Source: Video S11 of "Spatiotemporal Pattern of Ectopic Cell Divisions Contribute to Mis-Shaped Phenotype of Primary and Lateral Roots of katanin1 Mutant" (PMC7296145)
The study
The authors use long-term light-sheet microscopy of living, growing Arabidopsis thaliana roots to compare cell division patterns in wild type (Col-0) and in ktn1-2, a T-DNA null mutant lacking KATANIN1, the catalytic subunit of a microtubule-severing complex.

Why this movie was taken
It shows the ktn1-2 mutant in the mature part of the primary root, at the region of the first lateral root primordium, with the central cylinder as the tissue of interest; a separate movie shows Col-0. The plant stably expresses 35S::GFP:TUA6 (green), which labels microtubules, including those of dividing cells. Single panel; probably a median optical section, as a companion movie shows the projection, but this is not stated. Seedlings for this analysis were 5 days old. The printed clock runs from 0.0 to 10.0 h; images were taken every 5 min (121 frames). Scale bar 50 µm; field about 438 µm wide.

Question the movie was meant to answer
Do cells in the central cylinder of this region divide during 10 h, and if so where, how often, and in what orientation relative to the root axis?

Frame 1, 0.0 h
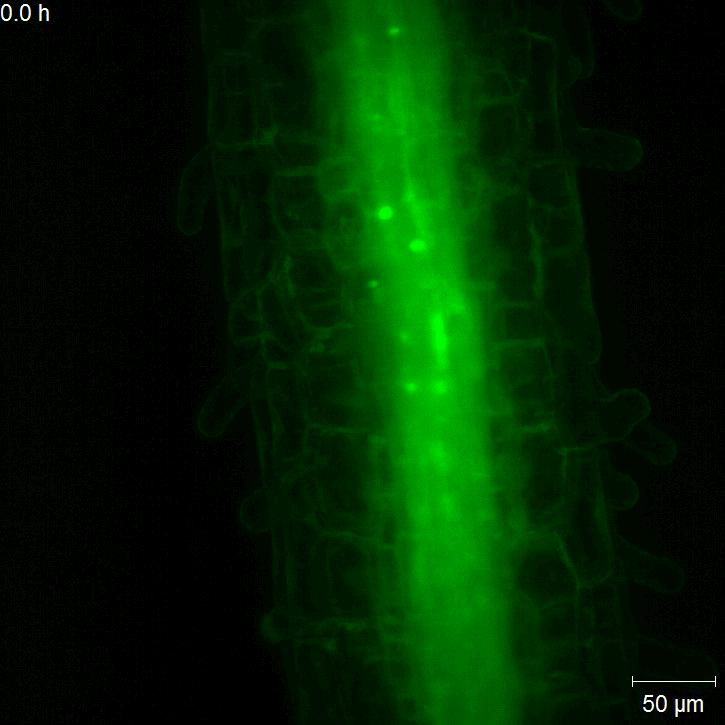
In this mature root, the central cylinder, with its pericycle, procambium and vascular strands, is the tissue still likely to hold division-competent cells, while the surrounding cortex and epidermis have differentiated. GFP:TUA6 brightens the stele because its narrow, closely packed cells are probably rich in cytoplasm and tubulin, though overlapping out-of-focus cells add to the haze. The outer cells are dim, with signal confined to a thin layer around large vacuoles, and the epidermis already bears hairs.

KATANIN1 normally severs microtubules at crossovers and nucleation sites, letting cortical arrays align and helping to shape preprophase bands, spindles and phragmoplasts. Without it, cells expand less anisotropically; the short, broad cortical cells and a root roughly 200 µm wide fit that defect. The movie asks whether stele cells still divide here, and in which plane.

Some probably are dividing already. Compact foci about 5–10 µm across stand out in the stele, as expected for spindles or phragmoplasts. One streak, about 35 µm long, runs along the root axis and could be a phragmoplast building a longitudinal wall. Two foci lie side by side at one level, possibly opposite edges of an expanding phragmoplast. A single frame cannot exclude tubulin-rich cells or aggregates; mitotic structures should change and vanish within an hour or so.

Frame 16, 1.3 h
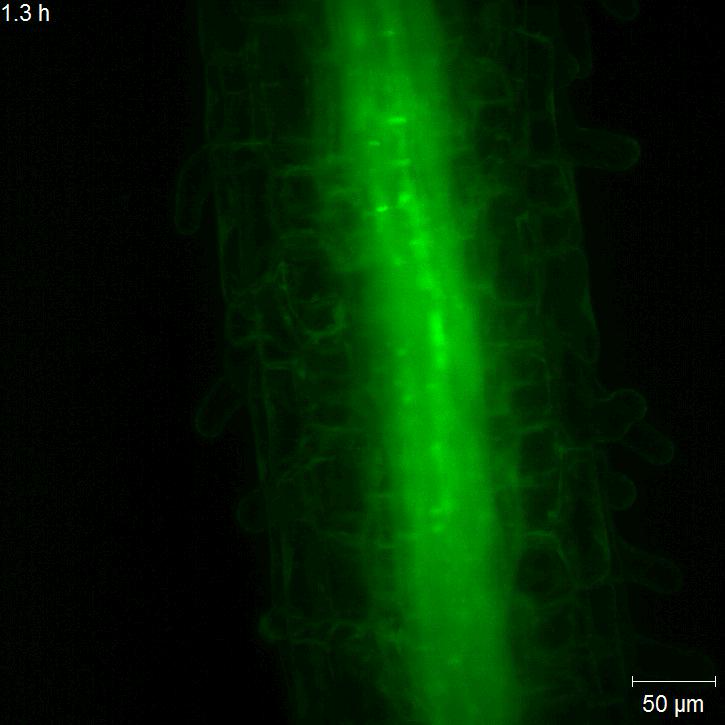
Stele cells are dividing lengthwise, repeatedly and in several files, which strengthens the mitotic reading of the foci. In the upper stele, the bright round GFP:TUA6 body of 0.0 h splits within about 10 min into two foci that move apart along the root axis, reaching about 47 µm separation by 0.9 h. A second body appears just above it, looks hollow at about 0.5 h, then parts in the same way; a third follows nearby from about 0.9 h. Each edge advances about 0.4–0.7 µm/min, as expected for a phragmoplast expanding both ways from mid-cell: microtubules disassemble behind each leading edge and reassemble ahead, guiding vesicles to a growing longitudinal cell plate. The short bars lying across the axis at 1.3 h are mostly such edges in transit, not transverse walls.

Mid-stele, each of the side-by-side foci gives way to a stacked pair by 0.2 h, so they are probably two dividing neighbours. These divisions would add files, fitting procambium or pericycle. In wild type, periclinal divisions in these tissues mark cambium activation in the upper part of 5-day-old roots [PMC13259593]; that this is the same process is my guess.

The long axial streak barely changes, so a longitudinal phragmoplast now looks unlikely; it is more probably a tubulin-rich, narrow cell. Cortex and epidermis show no comparable structures.

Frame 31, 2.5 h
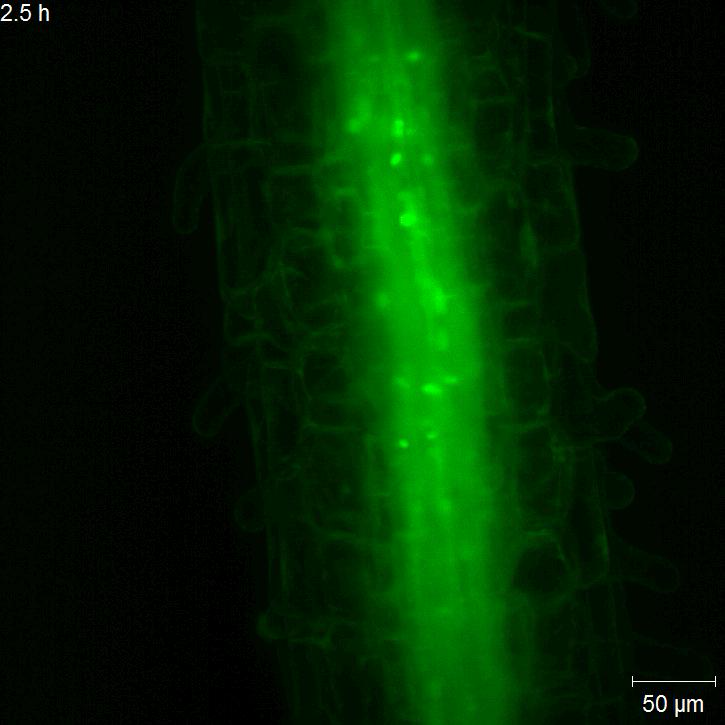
Stele cells finish one set of lengthwise divisions as others continue and a new set begins. The upper pairs mostly vanish by about 1.5 h, probably disassembling as their plates reach the end walls, though one edge travels on until 1.8 h. Low in the stele, a faint GFP:TUA6 pair that began to part at about 1.1 h keeps separating at roughly 0.7 µm/min per edge and spans about 105 µm by 2.4 h. If both edges belong to one phragmoplast, that cell is at least this long, and its plate keeps extending without KATANIN1. Division therefore does not pause near 2.1 h, although few bright bodies are present then.

Mid-stele, a compact body forms at about 1.7 h and splits at 2.0 h, its edges reaching about 35 µm apart by 2.5 h. A neighbour opens into a curved, ring-like profile at 2.0 h and sends one edge down the axis. These edges pass each other at 2.5 h, so the short, slightly tilted bodies at one level are mainly leading edges in adjacent files, not transverse phragmoplasts. By 2.3 h, compact bodies appear in several upper files, probably spindles or early phragmoplasts.

The axial streak fades abruptly at about 1.5 h, within one 5-min interval, while nearby tissue keeps its pattern. A vascular element losing its contents is one guess; a cell leaving the plane is another. Cortex and epidermis show no clear divisions.

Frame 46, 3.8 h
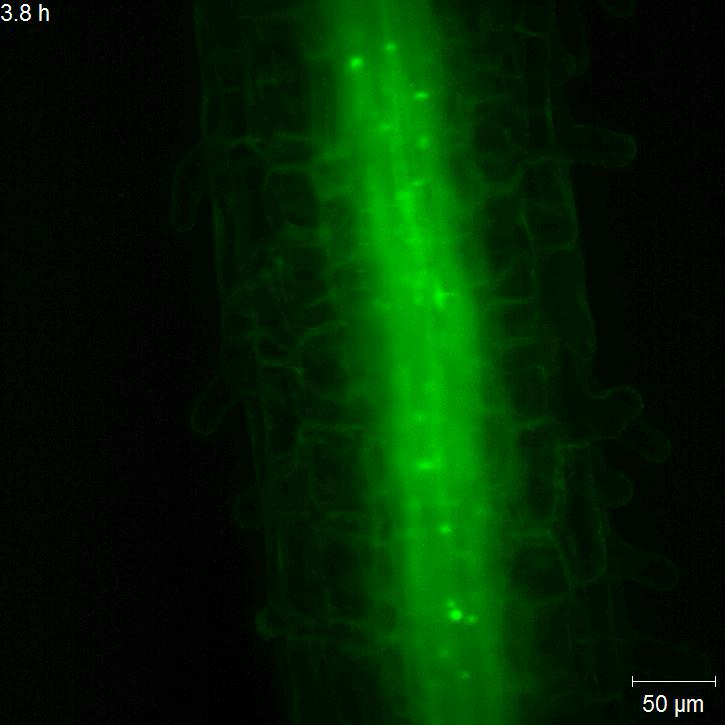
The new set of lengthwise divisions in the upper stele runs its course. The compact GFP:TUA6 bodies of 2.5 h split between about 2.5 and 2.8 h, and their edges part along the root axis at about 0.4–0.6 µm/min; one pair spans about 75 µm by 3.5 h. Around 2.9–3.3 h roughly ten foci coexist in neighbouring files, but many are paired edges, so they represent fewer dividing cells. One lower pair stops when only about 26 µm apart and vanishes by 3.2 h, perhaps in a shorter cell. By 3.8 h only a few upper edges remain, still moving away from their origins, so most of these plates are probably complete, though some may have left focus.

The tilted mid-stele row resolves into edges that travel on until about 3.2 h. Activity also extends lower: a compact body splits at 3.2 h, its edges parting steadily by 3.8 h, when a tight trio appears nearby. Division competence therefore extends along most of the visible stele, perhaps through shared local cues.

Not every body parts. A round one below the upper group lasts from about 3.0 to 3.5 h in place, and a bar about 13 µm wide lies across the axis low in the stele at 3.6–3.8 h; transverse or out-of-plane divisions could explain these. One elongated mid-stele patch persists throughout, so it is probably not mitotic. Cortex and epidermis still show no clear divisions.

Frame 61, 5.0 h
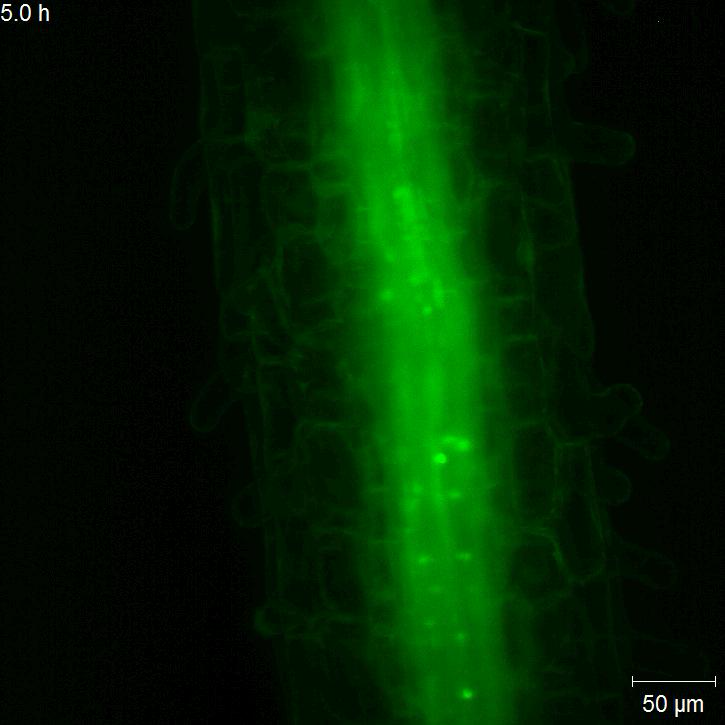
Stele cells go on dividing lengthwise, now most conspicuously in the lower stele. The tight GFP:TUA6 cluster of 3.8 h splits by 4.0 h into two sets of foci that move steadily apart along the root axis, reaching roughly 60 µm separation by 4.6 h while the cortical walls stay put. Each edge advances about 0.6–0.7 µm/min, in line with the earlier pairs. A fainter neighbouring focus follows a similar path, perhaps in an adjacent file or as part of the same ring. The pair that began to part nearby at 3.2 h carries its upper edge on until about 4.2 h.

Elsewhere the same sequence repeats. In the upper stele, a compact body splits at about 4.0 h and its edges stand about 65 µm apart by 4.8 h. Mid-stele, another splits at about 4.2 h and parts more slowly, roughly 0.4 µm/min per edge. Such divisions add files rather than shorten cells, fitting procambial or pericycle proliferation.

Upper stele activity fades by 5.0 h, while new foci appear mid-stele and a bright arched cluster forms below, probably newer divisions. Cortex and epidermis show none.

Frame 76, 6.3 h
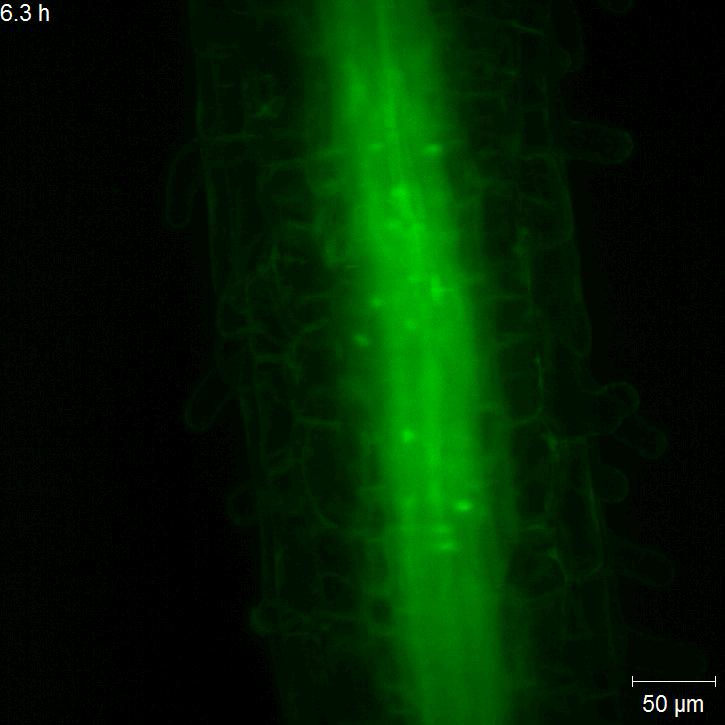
Several neighbouring stele cells divide lengthwise at overlapping times. The arched GFP:TUA6 cluster of 5.0 h resolves into adjacent pairs of foci. One pair separates along the root axis from about 12 µm at 5.4 h to 55 µm at 6.0 h, and its neighbour separates slightly earlier. Two older pairs, one from just below the arch and one lower still, are already about 75–80 µm apart by 5.6 h. The edges advance about 0.5–0.6 µm/min, much as before. The arch's upper edges are lost by 6.3 h, perhaps on reaching the cell ends, while a lower edge is still travelling. Such long, orderly expansion suggests that KATANIN1 loss does not prevent procambial or pericycle cells from completing most of a long cell plate, though wall straightness cannot be judged.

In the upper stele, a compact body at 5.4–5.8 h gives way to an edge that moves up the axis, with a fainter partner below, probably a spindle giving way to another such phragmoplast. Low in the stele, another compact body at about 6.0 h begins to part. By 6.3 h, foci also appear at the stele margin, possibly in pericycle. The lowest stele falls quiet.

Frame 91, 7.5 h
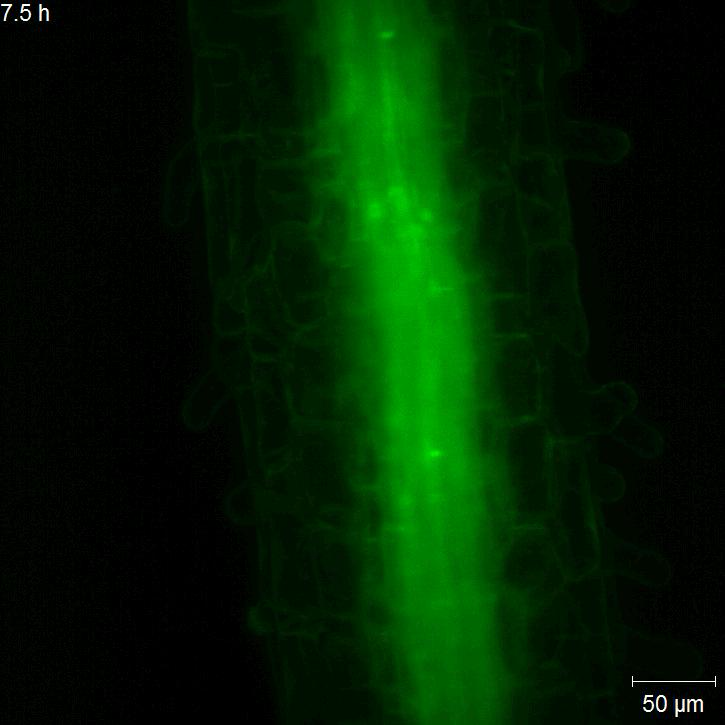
Stele cells continue dividing lengthwise through a lull, and the phragmoplast edges keep a nearly constant pace. The last lower edge from the arched cluster is lost by about 6.6 h. The compact body that began to part low in the stele at 6.1 h becomes a clear GFP:TUA6 pair in one file: its lower edge advances about 0.5 µm/min and its upper edge about 0.6 µm/min, so that they stand about 85 µm apart by 7.3 h. The lower edge is lost by 7.5 h, probably by disassembling as the plate reaches the cell's end wall, while the upper one is still moving into mid-stele. One cell at least this long is therefore being split along its length. Another edge enters the uppermost visible stele at about 6.8 h and moves down, so longitudinal division extends along most of this stele.

The focus at the stele margin also creeps along the axis, about 13 µm in 35 min, before fading. This fits a slower phragmoplast edge in pericycle, though endodermis is possible.

By 7.5 h, compact bodies gather in neighbouring upper files, probably new spindles or early phragmoplasts. Two neighbouring bright spots stay put throughout, so they are probably not expanding phragmoplasts.

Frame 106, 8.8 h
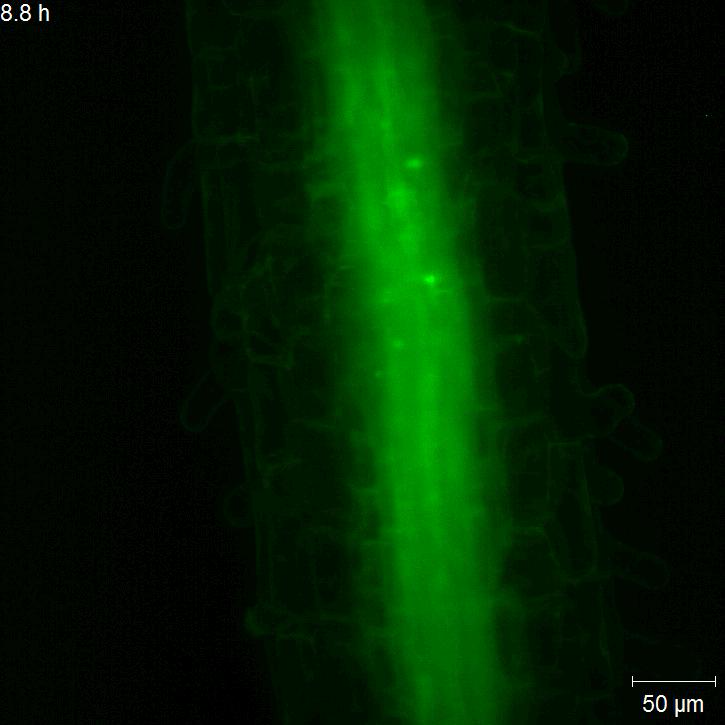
The compact bodies that gathered in upper stele files by 7.5 h, with a newer neighbour, now split lengthwise in turn, supporting their reading as spindles or early phragmoplasts. One GFP:TUA6 body stays compact until about 7.9 h; two foci then move apart along the root axis, from roughly 20 µm at 8.2 h to 70 µm at 8.8 h. Each edge advances about 0.6–0.7 µm/min, so this phragmoplast is probably laying a longitudinal plate in a cell at least 70 µm long, despite KATANIN1 loss. In a neighbouring file, a body splits at about 7.5 h: one edge climbs about 33 µm by 8.5 h, while its partner descends about 20 µm before fading near 8.1 h.

Between these edges, a third body that appeared at about 7.7 h parts more slowly, its upper edge moving only about 0.3–0.4 µm/min before it vanishes by 8.8 h. Expansion speed therefore differs between neighbouring cells, or a cell's end wall is near. The edge that entered the uppermost stele and the one climbing into mid-stele also fade, while two small foci appear mid-stele.

The stele margin shows no primordium bulge in this section, and lengthwise division in several files fits procambial proliferation; a primordium facing toward or away from the viewer could still be missed. Cortex and epidermis show no clear divisions.

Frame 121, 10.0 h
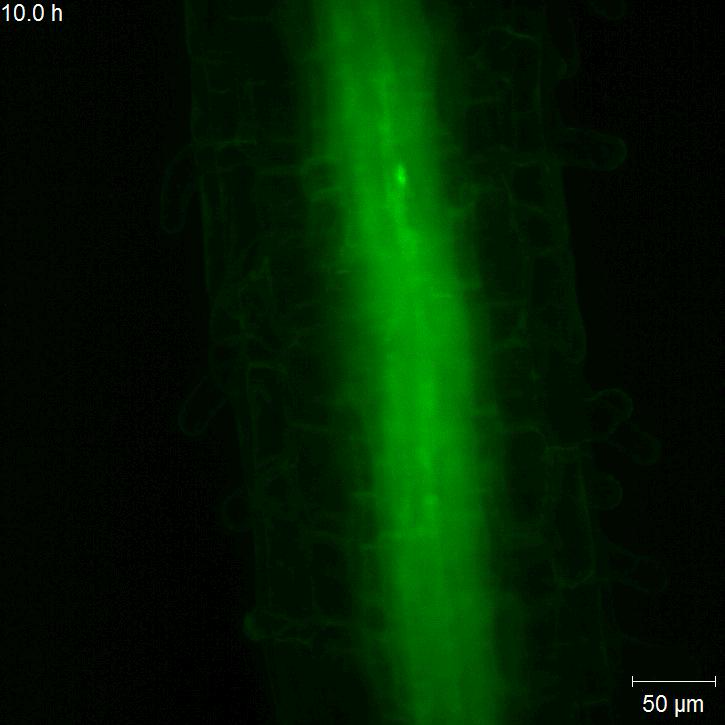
The upper stele cell carries its longitudinal division close to completion. Its two GFP:TUA6 phragmoplast edges keep parting at about 0.6 µm/min each, reaching roughly 100 µm separation by 9.2 h. The upper edge is lost by 9.3 h and the lower by 9.6 h, probably disassembling as the plate meets the end walls, though departure from the section is possible. If both edges belong to one phragmoplast, the cell must be at least 100 µm long. Without KATANIN1, its phragmoplast still sustains steady, extended expansion.

Mid-stele, a small body splits at about 9.0 h and its edges drift apart more slowly, to roughly 22 µm by 9.5 h, before fading. Just below, a compact body stays in place for about 35 min from 9.2 h and fades by 9.9 h without parting, so its plane is unknown.

At 10.0 h, after a lull, a bright body about 10 µm long appears in the upper stele, elongated along the root axis and absent 5 min before. It could be a young longitudinal phragmoplast seen edge-on, or an axial spindle; in Arabidopsis cambium stem cells, spindle angle does not predict the final plane [PMC13539979]. Division thus probably continues in the stele, while cortex and epidermis show none and no primordium is seen in this section.

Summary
In the stele of this mature ktn1-2 root, cells divide lengthwise again and again, from the first minutes, while cortex and epidermis show no clear division. GFP:TUA6 reports this as a repeated sequence. A compact body, probably a spindle or young phragmoplast, holds for tens of minutes, sometimes opens into a ring, then splits into two edges that part along the root axis and vanish. Phragmoplast microtubules turn over at these edges while vesicles build a longitudinal cell plate behind them.

Pairs part in the upper and middle stele from 0.1 h, low in the stele at 1.1–2.4 h, in the upper stele from 2.5 to 4.2 h, in the middle and lower stele from about 3.2 to 7.6 h, and in the upper stele again at 7.5–9.6 h. Edges move at about 0.3–0.7 µm/min, and the widest pairs reach about 100 µm, so some plates are very long. Figures become fewer after 6 h, and one axial body appears in the last frame. No primordium bulges in this section, but the companion projection shows a dome-like bulge on another flank, possibly a primordium out of this plane.

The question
Largely yes. Stele cells divide along most of the visible stele throughout 10 h, and at least twenty figures show two edges parting along the root axis, as expected of longitudinal divisions. Frames at 2.5, 5.0 and 7.5 h show clustered figures. Short bars across the axis are mostly edges of these phragmoplasts. No transverse division is demonstrated, but a few bodies fade without parting, so some may be transverse or seen from another angle. The count is a minimum, because haze and a single plane hide cells, and procambium cannot be told from pericycle with confidence. Radial and tangential longitudinal planes are also not resolved. In wild-type roots of this age, periclinal divisions of procambium and pericycle mark cambium activation [PMC13259593]; that is the likeliest setting, but it is an inference. The Col-0 companion movie shows the same axial parting, so lengthwise division here is not itself a mutant trait.

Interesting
First, phragmoplast edges keep a steady pace over up to 100 µm without KATANIN1. The median edge speed is about 0.54 µm/min here and in the Col-0 companion movie, yet the paired single-cell examples run at about 0.5 in the mutant and 0.65 in Col-0. In petiole epidermis, ktn1-2 phragmoplasts expand more slowly than in Col-0 [PMC5443160]. With one root each and unknown cell identity, I am confident of the speeds but not of their equality. Tracking many matched cells in volume, with a cell-plate marker, would test this.

Second, neighbouring cells often divide close together in time, as in the upper stele at 2.5–2.8 h and in the arched cluster at about 5.0–5.4 h. A local hormonal cue or shared cell-cycle history could coordinate them, but chance or several edges of one phragmoplast could mimic this. My confidence is moderate to low. Volumetric tracking with nuclear and cell-cycle markers, plus clustering statistics, would decide.

Third, most figures begin before about 5 h, and figures also thin out in the Col-0 movie. Stele proliferation may come in pulses, but a decline in both roots makes light stress or other shared imaging effects plausible. My confidence in the cause is low. Longer imaging at different light doses, with unimaged roots fixed at matched times, would separate these.

